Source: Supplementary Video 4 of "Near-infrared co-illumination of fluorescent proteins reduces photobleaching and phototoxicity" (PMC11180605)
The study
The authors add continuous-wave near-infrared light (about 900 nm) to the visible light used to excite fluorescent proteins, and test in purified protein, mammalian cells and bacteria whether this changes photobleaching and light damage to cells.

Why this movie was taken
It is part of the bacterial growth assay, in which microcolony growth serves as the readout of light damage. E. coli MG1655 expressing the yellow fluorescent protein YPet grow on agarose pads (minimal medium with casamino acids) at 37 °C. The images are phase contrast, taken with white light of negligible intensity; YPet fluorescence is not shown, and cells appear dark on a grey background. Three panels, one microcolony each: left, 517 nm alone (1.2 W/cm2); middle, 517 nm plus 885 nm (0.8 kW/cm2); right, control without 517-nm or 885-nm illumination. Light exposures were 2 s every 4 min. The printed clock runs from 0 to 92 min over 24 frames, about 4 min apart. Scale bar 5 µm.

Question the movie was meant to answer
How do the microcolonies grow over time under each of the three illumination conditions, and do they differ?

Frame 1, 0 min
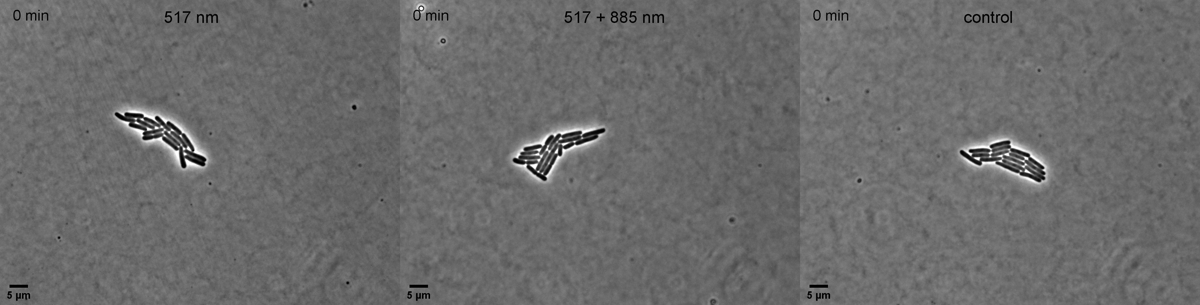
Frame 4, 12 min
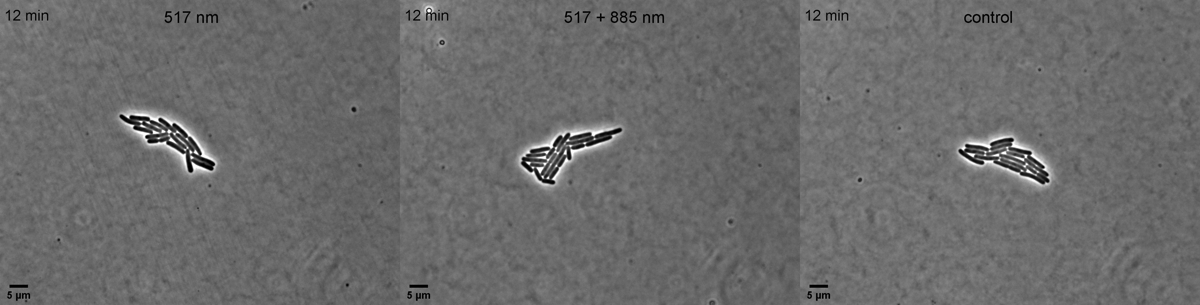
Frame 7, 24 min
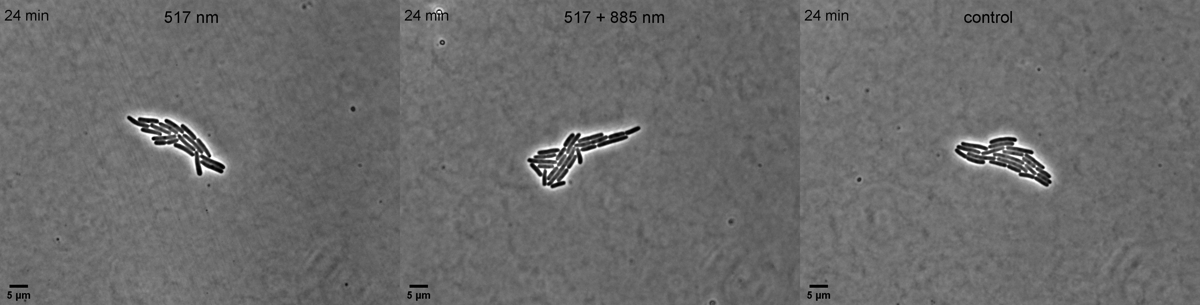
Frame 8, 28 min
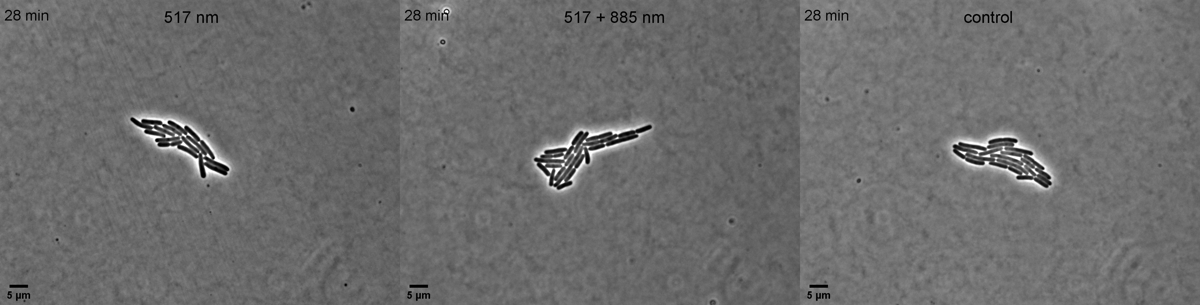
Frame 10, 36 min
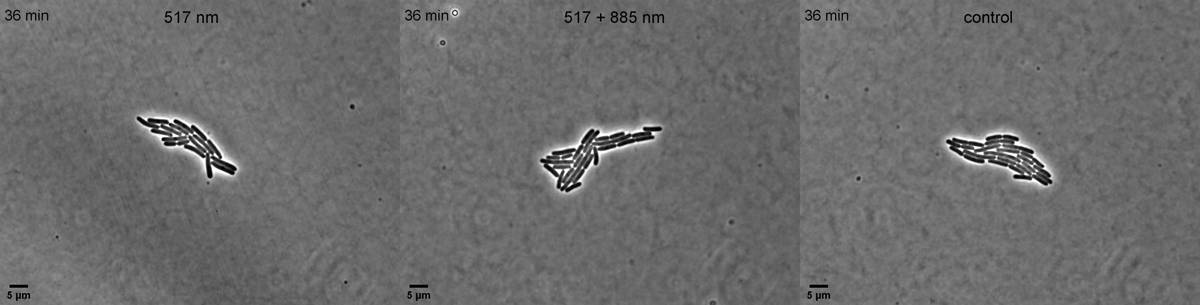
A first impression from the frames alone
Growth runs down gradually over successive exposures, with no sharp threshold and no visible recovery between them. Frames: the colony nearly matches the others for the first 4 min, lags by 12 min, grows at about a third of their rate by 24 min, and shows no measurable growth after about 44 min. Knowledge: stated exposures of 2 s at 1.2 W/cm2 give about 2.4 J/cm2 each, with nearly 4 min of dark between them. Inference: each dose may remove a fraction of remaining growth capacity faster than the dark interval restores it. A progressive loss of respiration, ribosome function or wall synthesis would fit better than one all-or-none switch. A delayed response to only the first few exposures would also fit, because dose and time rise together here.

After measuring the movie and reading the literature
Green-lit bacteria slow gradually, then nearly stop
In one colony of YPet-labelled E. coli given short green light pulses, all 12 cells that could be tracked throughout lost growth rate gradually over about 45 minutes, a slowdown the paper already plots as a colony average without discussing its shape.

The test that would settle the cause, switching the light off after a few pulses, was not done in the movie or the paper, so what follows separates a measured slowdown from an untested reason for it.

The slowdown is real. In the single 517-nm colony shown, growth runs at about 65-70% of the other two panels in the first 8 min, 29% of control by 16-24 min, and 2-3% after 44 min; dual-light and control colonies keep doubling every 57-60 min under the same measurement. The result holds across mask settings. A gradually falling rate fits the colony far better than an abrupt stop or a sudden partial drop. Two details of the first reader need correction: the colony lags from the start, and slight residual growth remains after 44 min.

A smooth colony curve might hide cells stopping suddenly at different times. I could track 12 of 17 objects throughout. A linearly falling rate beat an abrupt stop in 12 of 12, two of them narrowly. An exponentially falling rate did so in only 9 of 12, and one cell clearly preferred the abrupt stop to it; the exact form is therefore unsettled. Simulated abrupt stops were misread as gradual in 5% of runs for one cell and none for the other 11. Cells gained about 9-30% in length.

Why it happens is inferred. In the paper's plots, unlabelled bacteria under the same green light grow normally and near-infrared light rescues labelled ones, so YPet is the likely sensitiser. One-second pulses slow growth later. Read by eye, 1-s colonies keep about 41% of control growth at the total dose where 2-s colonies keep 7-11%. If the series are comparable, some capacity returns between pulses through repair, defence or dilution, contrary to the reader's 'no recovery'. But they are separate experiments, the mean 2-s curve does not start from full rate, and the 1-s time constant outlasts the recording. A delayed response to early pulses remains possible (about 20%). Respiration, ribosomes and wall synthesis are untested.

The paper already plots this curve as a mean of 14 colonies, ending at the value I measure; the text says only that such cells hardly grew. Its nearest independent relative shows Caulobacter slowing and stopping under repeated blue pulses. Yeast slow with cumulative dose, whereas hydrogen peroxide stops E. coli at once. What is left as new is small: graded decline within 12 tracked cells of one colony, and an unproven hint that dose reciprocity fails.

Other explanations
1. Abrupt per-cell stops at scattered times, averaged smooth (about 4%). For: exponential decline fails to win in 3 of 12 cells (6, 10, 12); 5 of 17 objects unmeasured. Against: linear decline beats it in 12 of 12; simulated abrupt stops are almost never called gradual. Seen.
2. Delayed response to the first few pulses only (about 20%). For: dose and time rise together; growth already lags in the first 4-8 min; Caulobacter stopped after fewer than 10 blue pulses and did not resume in 255 min (PMC7193368). Against: a fixed, dose-independent delay does not fit the 1-s series, but a delay graded by early dose is not excluded. Untested.
3. Additive loss per joule with no recovery (about 8%). For: one exponential fits this colony. Against: 1-s and 2-s curves do not superimpose at equal dose, though experiment-to-experiment differences could explain that. Untested.
4. Pad, nutrient, heat or focus artefact (about 3%). Against: the two other panels grow steadily; unlabelled cells are unaffected; outlines stay sharp.

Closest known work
Nearest: PMC11180605 (source; passages and figures opened): same averaged curve already plotted. Left as new: only the per-cell graded decline (12 of 12 tracked cells, 1 colony) and an unproven hint of dose non-reciprocity.
Nearest independent paper: PMC7193368 (passages opened): repeated 1-s blue exposures slow Caulobacter within 5 and stop it by 10, with individual-cell growth quantified and no resumption in 255 min; E. coli stops after 15 CFP exposures, while YFP excitation only slows it. Differs: violet/blue light, 1-min interval, not ascribed to the fluorescent protein. It already suggests that longer gaps reduce photodamage load.
PMC7718758 (passages opened): yeast growth rate falls with cumulative light dose above a no-effect threshold, largely independent of interval. Differs: yeast; rate reduction rather than arrest.
PMC6698664 (passages opened): H2O2 stops E. coli growth immediately, with full recovery after a dose-dependent lag. Differs: single chemical bolus, abrupt onset.
PMC4683004, PMC6769541, PMC6177443 (not opened, abstracts only): light-activated protein photosensitisers toxic to bacteria.

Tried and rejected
Dark-pixel area was noisier than filled area. Local-threshold segmentation merged touching cells (9-23 objects); a ridge filter replaced it (15-18). Five of 17 objects dropped for incomplete tracks. The constant-then-linear colony fit had unconstrained parameters. My first version said each cell declines 'smoothly' with an exponential tau; the exponential form wins over an abrupt stop in only 9 of 12 cells, so the claim is now 'gradual' only. Also withdrawn: that elapsed time alone is excluded, since the 1-s and 2-s series are separate experiments. Per-cell tracking was not run on the control colony; simulated stops were used as the test of the method. Tau was not related to YPet level because the 0-min fluorescence image looks saturated. Video 2 was no use for growth.

